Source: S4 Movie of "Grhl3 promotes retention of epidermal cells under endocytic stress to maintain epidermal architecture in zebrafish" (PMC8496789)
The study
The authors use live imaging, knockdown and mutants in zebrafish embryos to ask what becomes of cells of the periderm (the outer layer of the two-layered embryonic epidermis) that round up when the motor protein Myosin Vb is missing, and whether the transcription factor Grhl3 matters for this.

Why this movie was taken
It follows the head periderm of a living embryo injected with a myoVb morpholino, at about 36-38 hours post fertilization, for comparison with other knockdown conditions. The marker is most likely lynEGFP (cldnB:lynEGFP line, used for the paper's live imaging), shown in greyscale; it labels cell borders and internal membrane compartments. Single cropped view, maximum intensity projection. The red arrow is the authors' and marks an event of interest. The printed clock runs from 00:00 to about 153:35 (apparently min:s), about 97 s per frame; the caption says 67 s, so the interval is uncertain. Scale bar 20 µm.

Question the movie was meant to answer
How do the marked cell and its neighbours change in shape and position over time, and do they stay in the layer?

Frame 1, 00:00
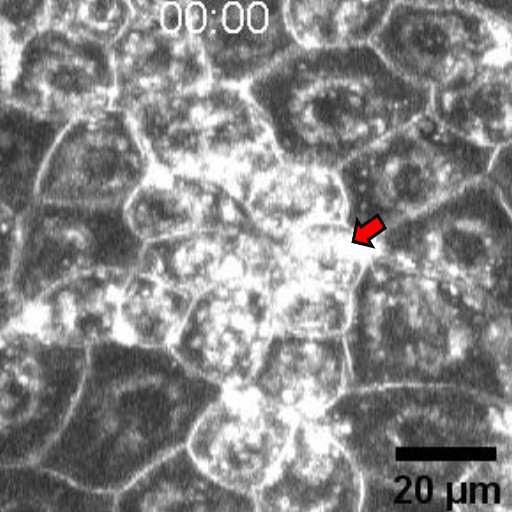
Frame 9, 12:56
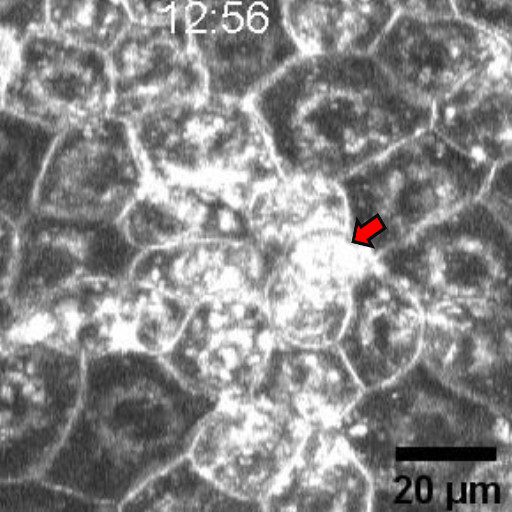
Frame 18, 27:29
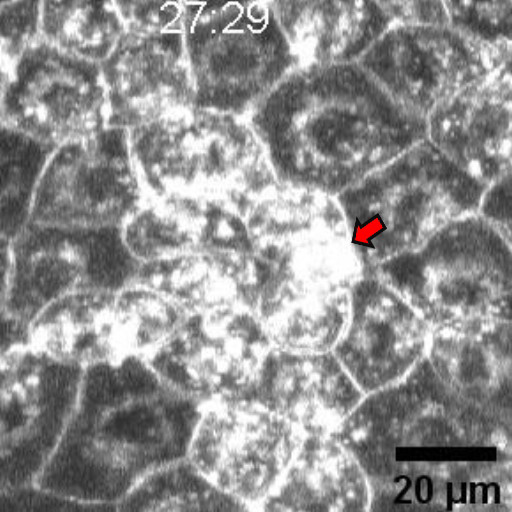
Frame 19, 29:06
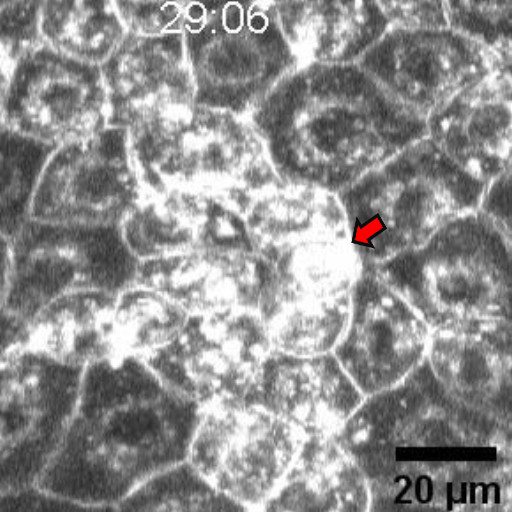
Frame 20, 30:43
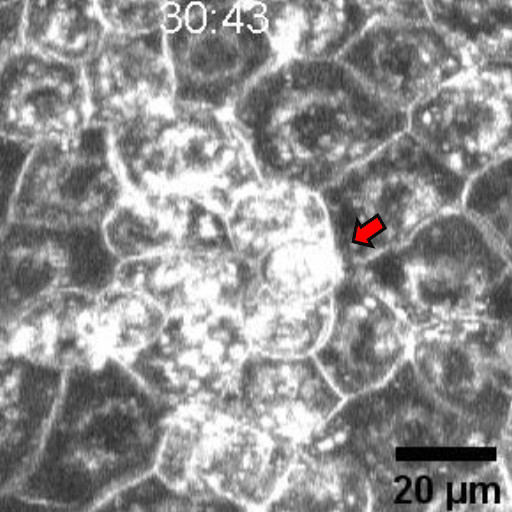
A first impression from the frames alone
Scattered membrane bodies in one cell seem to gather into a single dominant central body. Seen: early frames show many separate lynEGFP-rich bodies, partly in a ring. By about frames 22-41 they look fewer and larger. From about frame 46 one irregular body several micrometres wide dominates and persists through several changes of focus. Known: Myosin Vb loss causes endosomes and lysosomes to accumulate. Inference: the backlog may mature by clustering or fusion, so the cell may be compacting its load rather than only adding to it. A projection cannot separate fusion from overlap in depth, and rising brightness exaggerates merging.

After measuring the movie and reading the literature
Scattered membrane bodies gather into one central mass
In one fish skin cell (of three measured in one film) lacking a membrane-recycling motor, several separate bright membrane bodies came to appear as a single mass about 5 micrometres wide within roughly 13 minutes and mostly stayed that way, but the film cannot show whether they fused, huddled or merely stacked above one another.

The decisive tests, z-slices, unsaturated intensity, organelle labels and more cells, cannot be run from these files. What follows is a pattern in one cell of three measured, in one movie.

Periderm cells that lack Myosin Vb cannot return endocytosed membrane to the surface and fill with endosomes and lysosomes. The first reader thought the scattered bodies in one such cell gather into one central body.

The change in pattern is there. Early, the cell holds several separate bodies. At frames 29-33 two or three lobes remain; they touch at 34-36 and form one mass from 37. With a threshold set by rank within the cell, the largest body holds 0.51 of the bright area in frames 1-24, 0.52 in 25-36, 0.87 in 37-48 and about 0.80 afterwards. The step spans about 52-65 minutes on the clock, earlier than the first reader placed it.

The movie brightens overall, and brightening early frames merges bodies at a fixed threshold, so viewing at fixed display is unsafe. Yet over frames 29-45 the cell's brightness is nearly flat. The large image jump comes later; a 3-pixel shift does fall at frame 37.

Several measurements cut against a clean single body. Lobes join at frame 34 and part at 35. Satellites remain, the body count is not monotonic, and one setting gives only 0.63 for frames 59-68. Early frames 3-7 sometimes reach 0.73.

The mechanism is open. Hand outlines give a 10% smaller area and rounder shape across the step, so cluster formation and mere stacking in the projection cannot be separated, nor can the order of gathering and rounding. In the hardly saturated S1 movie, rounded cells of the same genotype hold central granular masses, and S4-like display makes them look more solid. I therefore favour a tight cluster, at about even odds, over overlap and then fusion. Adaptive 'compaction' is untested.

It does not repeat in five other movies, only one of which has the same genotype, at a later stage. The two other S4 cells show no clear step, though one was already packed.

The source paper reports perinuclear accumulation and persistence but, in what I read and viewed, not this event. The same laboratory already showed these bodies growing and lysosomes collecting around the nucleus, and giant late endosomes are known in human cells without MYO5B. What is left as new is one live, unexplained example of a known trend.

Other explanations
1. Overlap in depth as the cell rounds. About 30%. For: projection only; f34 joins and f35 separates; circularity rises over the same interval; in S1 and Fig 1K-N filled centres and nuclear rings occur in the same phenotype. Against: dominance persists for about 95 min by the clock.
2. Fusion into one large compartment. About 14%. For: lobed at f37-43, compact and nearly round at f57-61; giant late endosomes exist in MYO5B-null cells. Against: arms and lobes return from f69; no lumen seen; saturation prevents a check that signal is conserved.
3. Display brightness or focus artefact for the step. About 4%. Against: constant brightness, rank threshold, crisp satellites. For: 3-px shift at f37; blur can mimic it.
4. A fragment of the neighbouring arrow-marked cell over or inside this cell. About 2%. Against: lobes are visible in the cell before joining.

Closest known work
Nearest opened: PMC4169241 (passages read; same laboratory). In myoVb-deficient periderm, lynEGFP bodies appear from 24 hpf and grow in number and size; endosomes increase and lysosomes accumulate perinuclearly; dextran reaches large perinuclear acidic vesicles. Same tissue, knockdown and marker. Left as new: following one cell through an apparent gathering within about 13 min; the passages read rely on staged time points and uptake assays.
PMC6855566 (opened): MYO5B loss gives giant LAMP1/Rab7 late endosomes in Caco2 and vacuoles in HEK293 cells, also seen live, attributed to ion imbalance and swelling; differs in being distended lumens in cultured cells, not gathering bodies.
PMC5161235 (opened, only front matter returned): microvillus inclusions in the same mutant's gut; different tissue and structure.
Abstract openings only, not opened: PMC2533098 (Myosin Vb tethers peripheral endosomes), PMC8610251 (lysosome coalescence under PIKfyve inhibition).

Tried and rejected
Fixed threshold (225): largest body climbs to 99 um2, driven by brightening; rejected as a measure. Raising early frames x1.4, or matching their histogram to f61, merges bodies at a fixed threshold, so the first reader's stated refuting test comes out positive for fixed-display viewing; the rank-based step is what survives. Blur of sigma 4-5 px mimics the merge; sharpness did not change. Control cells in S4: bottom cell 0.83-0.98 at top 25% from frame 1 (already packed, insensitive) but falling to 0.65-0.71 late at top 15%; upper cell 0.51-1.0 with no lasting step. S1 cells: central cell already 0.93 at f1; a dispersed cell went only from 0.31 to 0.58 (top 25%) and 0.33 to 0.35 (top 15%) under S4-like mapping, so saturation alone does not make a single body there. Body count rejected as a measure because it is not monotonic.

